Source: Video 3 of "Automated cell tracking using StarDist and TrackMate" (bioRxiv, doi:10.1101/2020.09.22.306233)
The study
The authors describe a workflow for following cells in 2D movies. StarDist, a deep-learning network trained on hand-annotated images, finds the objects in each frame, and TrackMate links their centre positions from frame to frame. They try it on fluorescent and brightfield recordings of several cell types.

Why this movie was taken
It is the example with non-adherent cells under flow. AsPC1 human pancreatic cancer cells (500 000 cells/ml in PBS) are perfused with a peristaltic pump through an Ibidi microchannel at a stated speed of 300 µm/s. They are filmed live in brightfield with a 10x objective. There is no fluorescent marker; the grey image is transmitted light. The thin coloured lines are local tracks added by the software, not part of the specimen. The paper colours the full tracks in its related figure by x coordinate; whether the same colour code is used in this movie is not stated. Single panel, 250 frames; the time between frames is not given and no clock is printed. Scale bar 200 µm.

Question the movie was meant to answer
How do the cells move through the field under flow, and how well do the software's tracks follow individual cells?

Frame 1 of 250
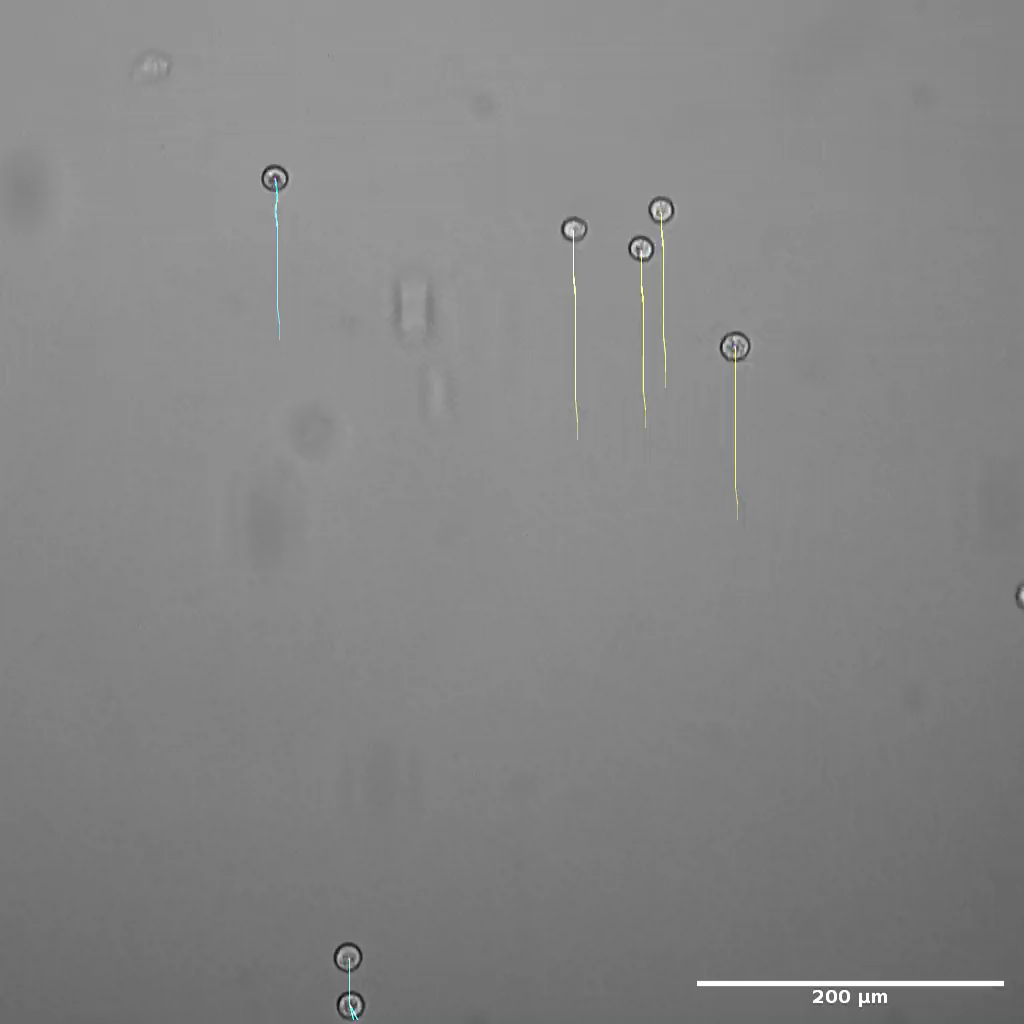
These are AsPC1 pancreatic cancer cells, suspended in PBS and carried by pumped flow through a microchannel. As carcinoma cells they normally spread on a substrate; once detached, cortical actomyosin tension pulls them into spheres, much as in tumour cells shed into blood. They cannot swim, so fluid drag should set their motion. In laminar channel flow, fluid is fastest at mid-depth and slowest near the walls, so a cell's speed depends on its height, and denser cells tend to settle into the slow layer. The movie tests how the cells travel and whether tracks keep each identity.

At the start, seven sharply focused cells are round, about 16–19 µm across, with refractile rims and no visible protrusions, as expected of unspread cells. They probably share one depth, perhaps near the floor. One pale, irregular body lies with its long axis across the flow. Other faint bodies are out of focus, several drawn out along the same axis as the tracks; these are probably cells at other depths moving fast enough to smear during exposure, though the faint round spots could equally be dirt.

Five tracks run nearly parallel for about 105–140 µm. With no earlier frames, they presumably show paths still to come, predicting similar transport rather than independent crawling. Two cells near the downstream edge lie in line, about 30 µm apart, where the linker could confuse them.

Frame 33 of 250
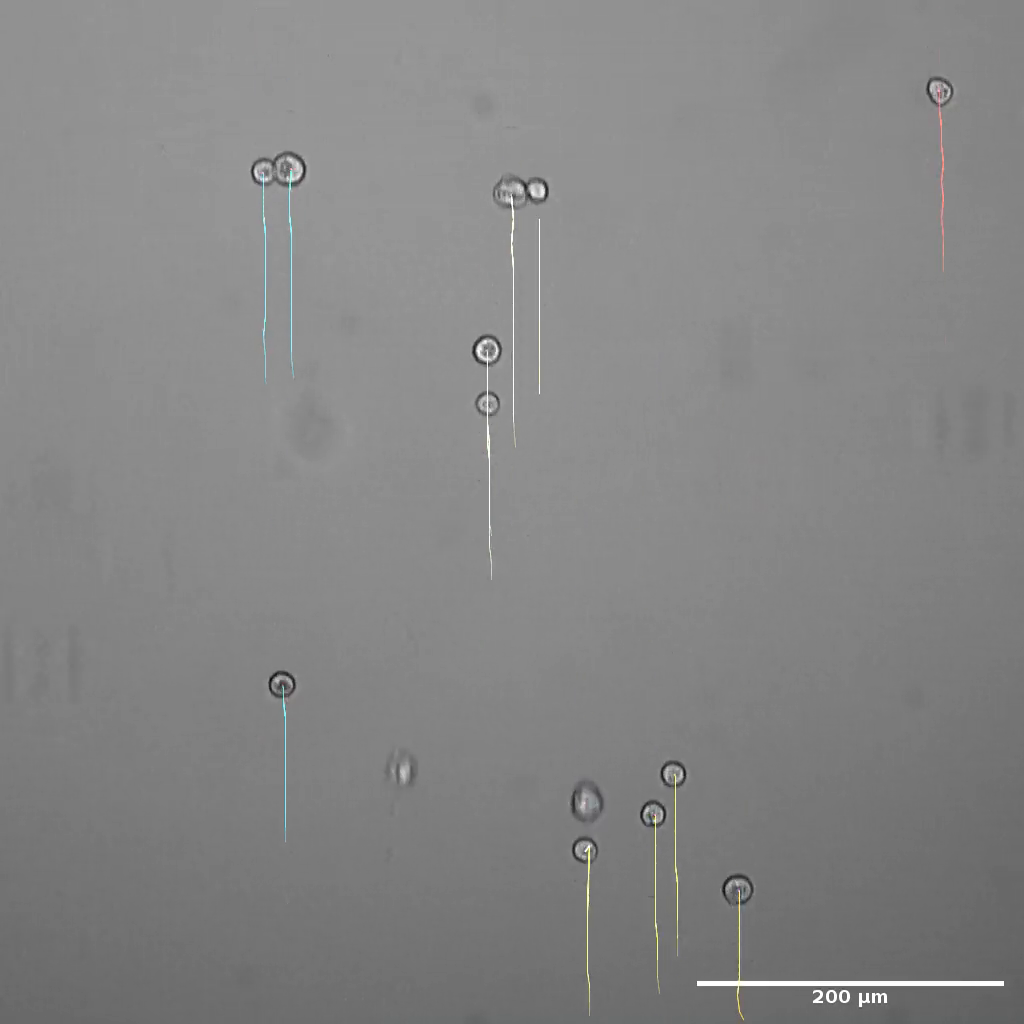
Fluid drag carries the cells downstream while shear turns them: the round cells roll as they travel, their internal granules passing from one edge to the other and repeating every 10–11 frames. A pale, spindle-shaped body at about 32 µm per frame shows this best, flipping from across the flow to along it and back about every six frames. Nothing visibly steers or crawls. The five tracked cells stay round and travel roughly 330–405 µm along the lines drawn ahead of them, with little sideways drift, supporting the idea that tracks show future paths.

The fastest of the five slows smoothly from about 13.7 to 11.7 µm per frame while its neighbours hold 10–11.5, probably because it is sinking into slower fluid. The largest is not the fastest, so height probably matters more than size. A blurred cell closing from behind moves nearly three times faster, and a smeared one nearly four.

Two side-by-side doublets enter and stay in contact, perhaps through residual cadherin adhesion; another pair keeps about 35 µm spacing. In one doublet, the smaller cell's track starts ahead of it, suggesting a missed detection. Some faint round spots have not moved, so they are probably dirt.

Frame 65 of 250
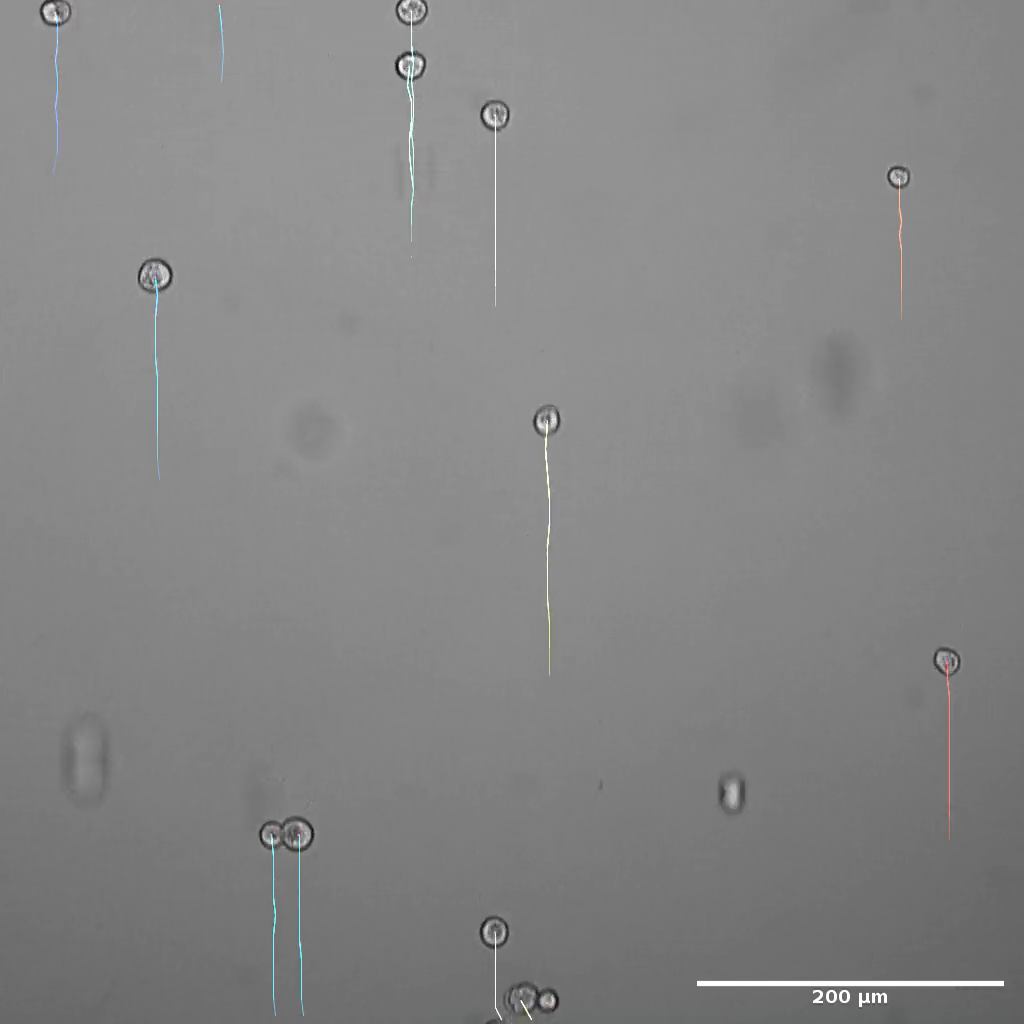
Shear in the flow is rearranging neighbouring cells: the larger-plus-smaller doublet travels about 530 µm and overtakes the pair in line beside it, while the other doublet covers only about 430 µm. Both doublets stay joined while rolling about the axis through their two cells, one turn in about 10 and 11 frames; that axis stays across the flow, so the contacts withstand drag and rotation. The adhesion molecules cannot be identified.

The pair in line narrows from 35 to about 27 µm, then widens to nearly 60 µm as the doublet passes. The rear cell holds its speed while the front cell accelerates from about 11.4 to over 15 µm per frame, probably dragged along by fluid the doublet displaces or nudged into a faster layer.

Another close overtaking disturbs a cell and its track. A blurred cell passes over the focused cell that had been slowing; that cell is briefly hurried along, then drops to about 9.8 µm per frame, as if pushed toward the wall. Its track jumps onto the overtaker at frame 34 and back by 36, while the overtaker's own track ends: a brief identity swap.

Newly entered cells widen the focused layer's speed range to nearly twofold; the slowest is among the smallest, consistent with its centre riding closer to the wall. Smeared cells still cross untracked, and the doublet's smaller cell has a break in its track.

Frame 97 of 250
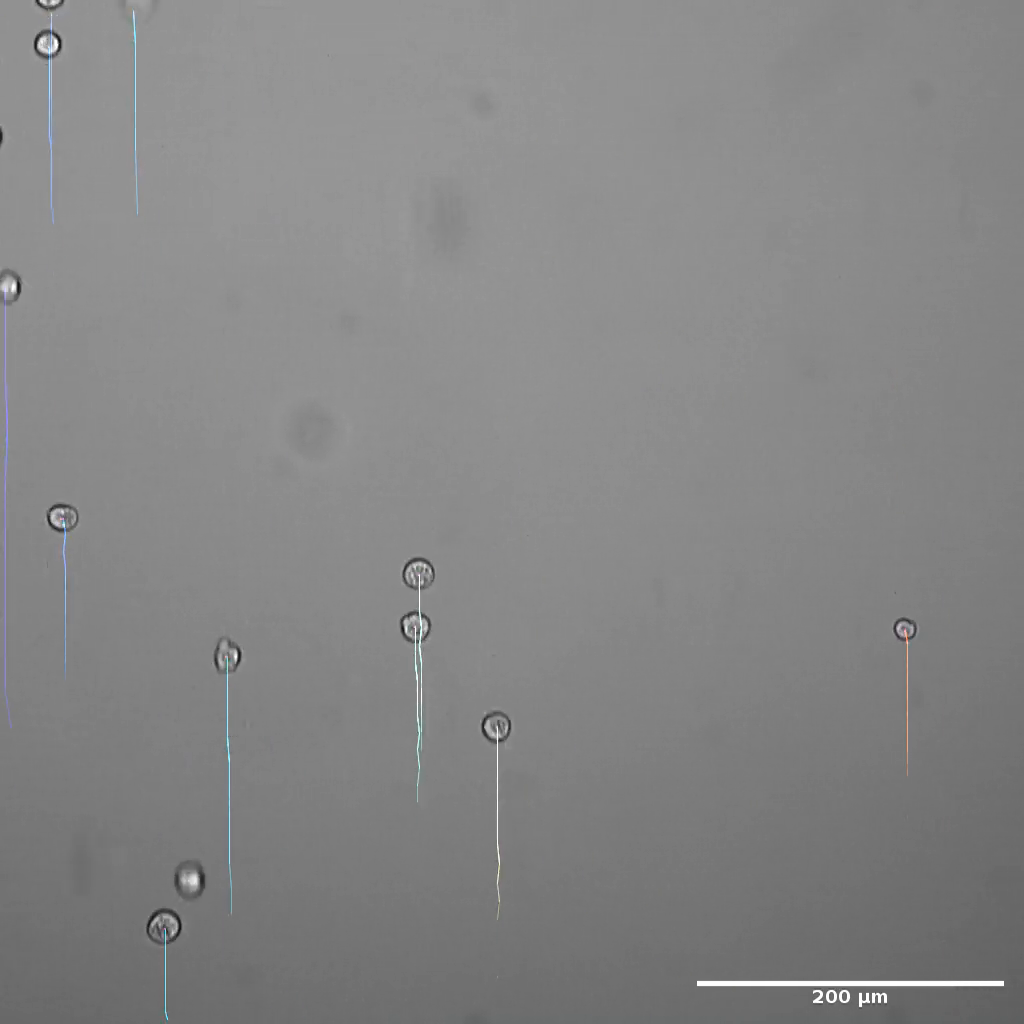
The channel keeps sorting cells by speed, probably according to height above the wall. The largest focused cell moves steadily for about 425 µm, even as a smeared cell passes directly over it at about six times its speed. Neither is visibly deflected, which suggests well-separated layers. The smallest cell covers only about 295 µm, but size is not decisive: a mid-sized newcomer runs roughly 30% faster than the largest.

Rolling helps judge height. The largest and smallest both turn once in 10–11 frames and travel about twice as far per turn as their rims would carry them, as expected for cells slipping just above the wall rather than gripping it. The newcomer is lobed, and its outline cycles about every nine frames, so shear tumbles it; it goes farther per turn, which suggests that it rides higher. It may be a blebbing cell or a tight doublet. Another cell slows from about 18 to 15.5 µm per frame, probably sinking.

An in-line pair eases from about 37 to 35 µm apart without touching, and its overlapping tracks still start at separate cells. A fast, slightly blurred cell at the channel-field margin is tracked, while a similar one beside the largest cell is not, so detection, not speed alone, limits tracking.

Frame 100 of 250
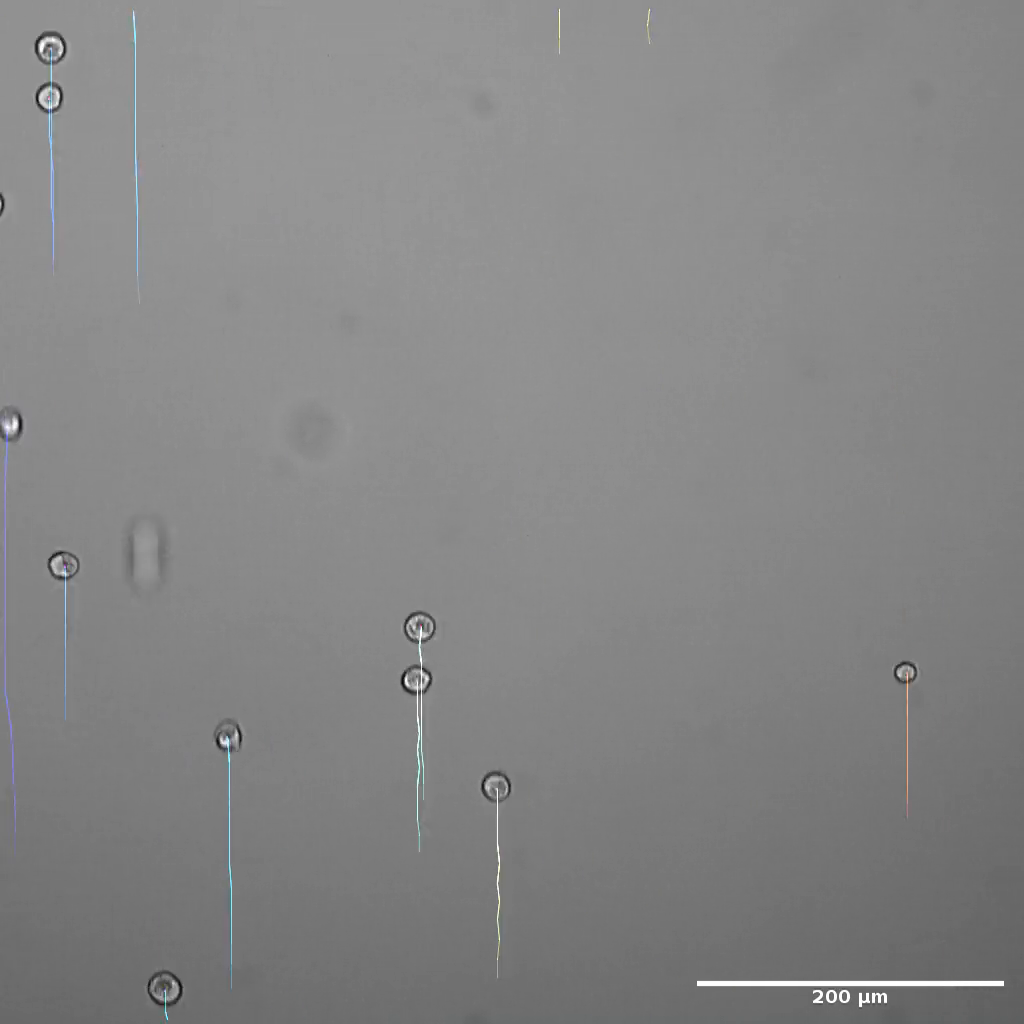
The channel flow is shearing fast cells past slow ones without visibly disturbing them. An untracked blurred cell passes the largest cell at about 2.7 times its speed. Their outlines nearly meet, yet neither changes course and the largest holds about 13 µm per frame, supporting different depths.

The spread of speeds is wide: one smeared body covers roughly 120–130 µm per frame and another almost 200 µm, about 20 times the smallest cell. In a channel a few hundred micrometres deep, that ratio would fit focused cells skimming within about a radius of the wall, in line with their rolling.

The lobed cell keeps its 30% lead over the largest while its lobe and bright patch move round again, as expected in the middle of a tumble. The in-line pair stays about 35 µm apart.

Tracks can precede cells, since one near the upstream edge keeps its start point after the smeared body there leaves; it and two short new tracks probably mark cells about to enter.

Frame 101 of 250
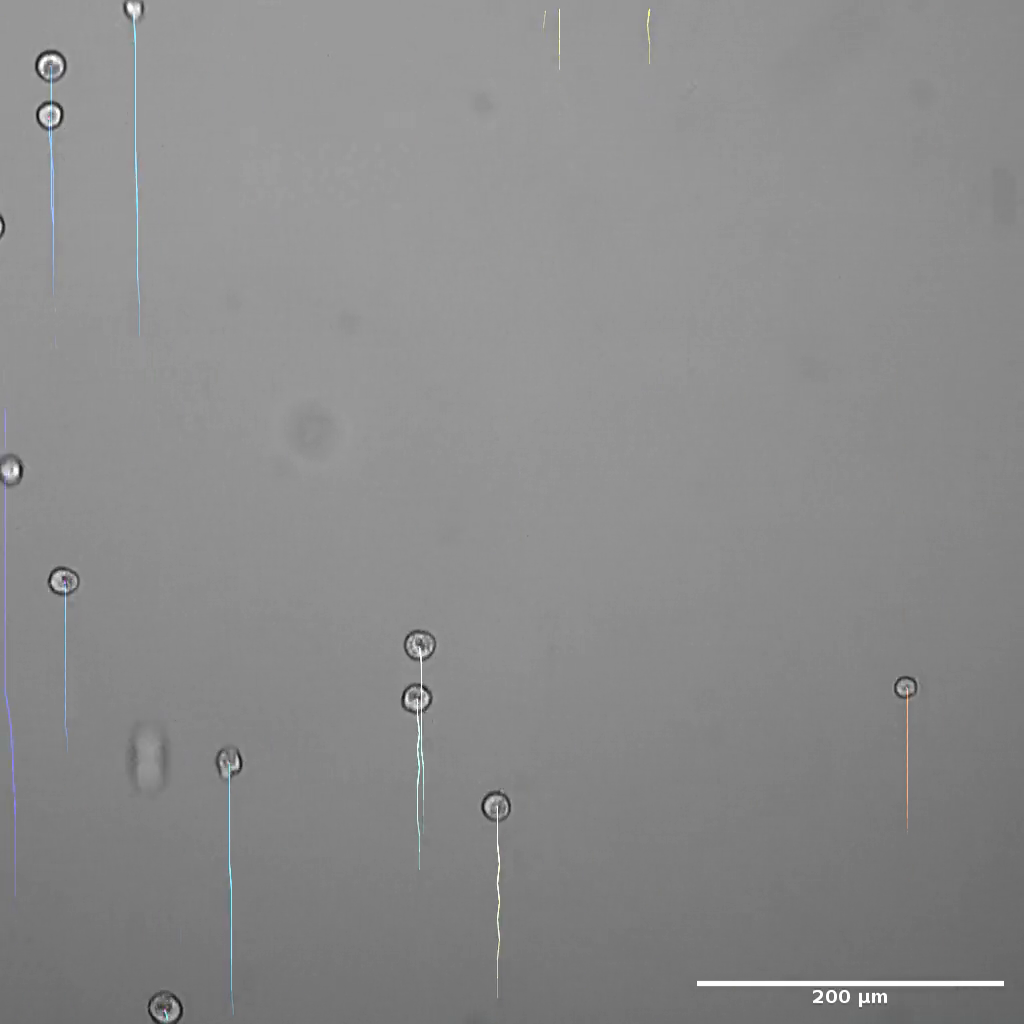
Flow keeps delivering cells in layers, and one arrival settles how to read the tracks. A bright cell has just entered at the upstream edge, exactly where an empty track was waiting, so that track did precede its cell. Every track tip advances about as far as its cell does, and most tracks span some ten frames of travel, so track length works as a speed readout. It gives the newcomer about 21 µm per frame, roughly twice the smallest cell's 9–10, probably because it rides higher. The whole field brightens by about 4% in this frame, an illumination or display change that should not be read as cells changing.

The untracked smeared cell covers about 133 µm and draws level with the lobed cell, about 50 µm to its side, without visibly deflecting it. The lobed cell moves about 17 µm while its notch and bright patch shift again. Its repeat of about nine frames means that it turns some 40° in this one step, a rate expected of shear-driven tumbling near a wall.

Both in-line pairs keep their spacing. A track segment now lies behind the fast cell at the field margin, perhaps belonging to a follower.

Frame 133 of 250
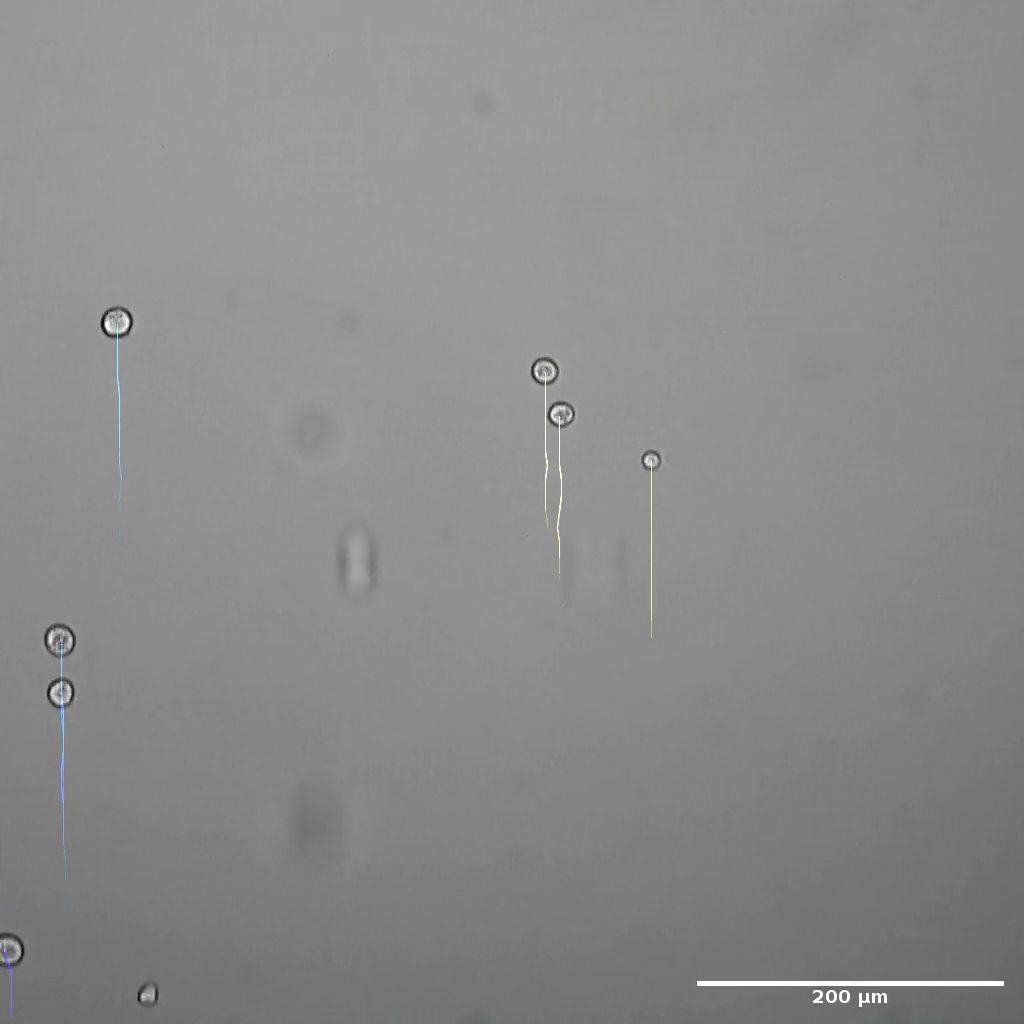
The flow still sorts cells by height, and one cell appears to be changing layer as it travels. The bright newcomer slows gradually from about 21–22 to 18 µm per frame. The in-line pair speeds up slightly, so a pump slowdown cannot explain this; the newcomer is probably settling toward the wall. Its outline alternates between round and pointed about every nine frames, so it also tumbles, and its loss of a bright centre may reflect turning as well as a new depth.

Three cells entered along the waiting tracks, confirming that these ran ahead. The smallest, about 12 µm across, began nearly level with the leading larger cell and is now 30 µm ahead, moving about 15% faster. The newcomer is similarly small, so this weakens the earlier idea that small cells ride lowest and slowest.

An oval cell kept its long axis across the flow, unlike the lobed cell, yet it too is rolling: its internal pattern repeats about every 11 frames, so the long axis is the axle and the outline hides the rotation. The track segment at the field margin fits a follower that has since drifted into view. Smeared cells remain untracked.

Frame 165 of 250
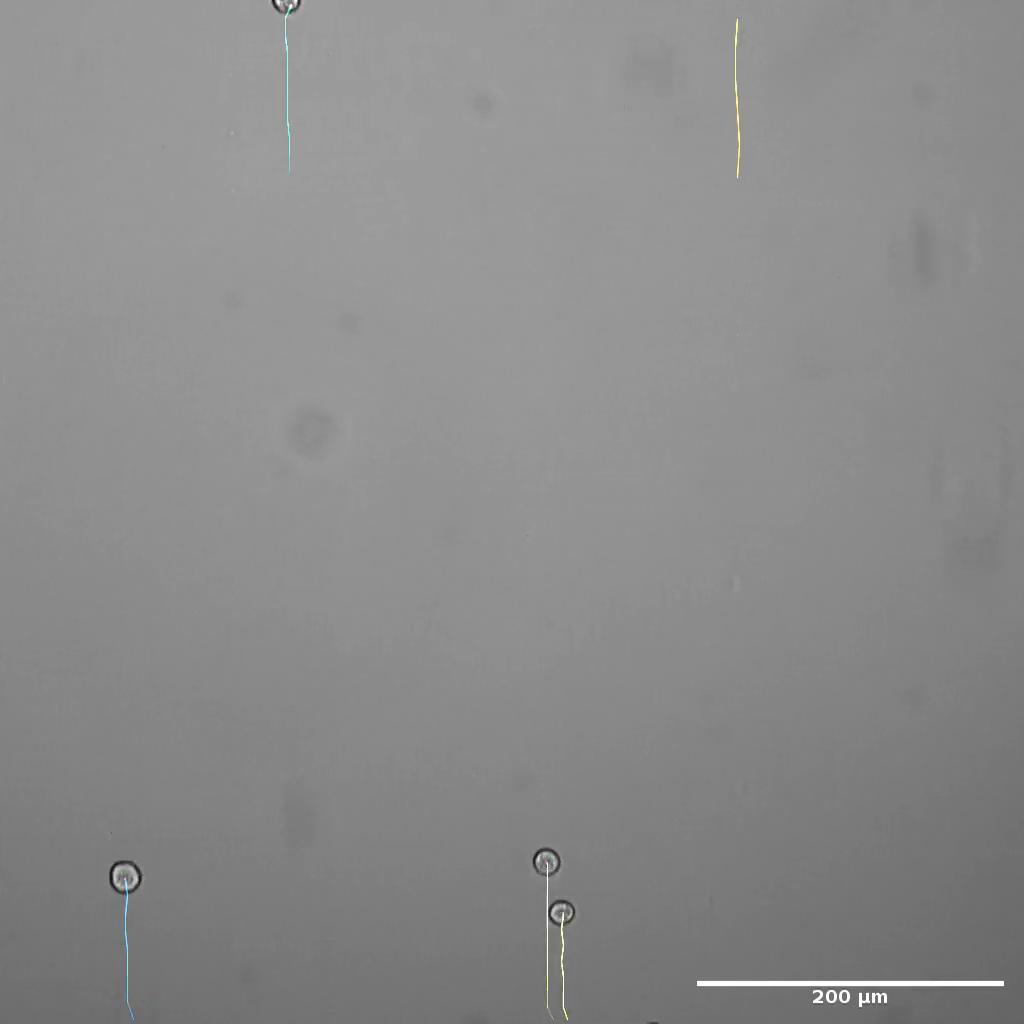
The flow now carries the focused cells at almost constant speed, so none visibly settles further, slows or sticks to the wall. The large cell (about 20 µm across) and the smallest (about 12 µm) both cover roughly 11 µm per frame, confirming that size alone does not set speed. The middle pair moves at about 10 µm per frame, its spacing widening only from 31 to 35 µm. Averaged over several frames, no pump pulsation shows.

A bright, slightly blurred cell at about 60 µm per frame overtakes a faint ring moving at about 40, roughly 16 µm to its side, without visibly deflecting it; different depths would explain this. The ring is slower yet fainter, so it may be a lysed cell with little refractive contrast. Neither is tracked.

One cell enters on a waiting track; another track still lacks its cell. Three tracks bend sideways at the downstream edge, probably a cropped-outline error rather than real drift.

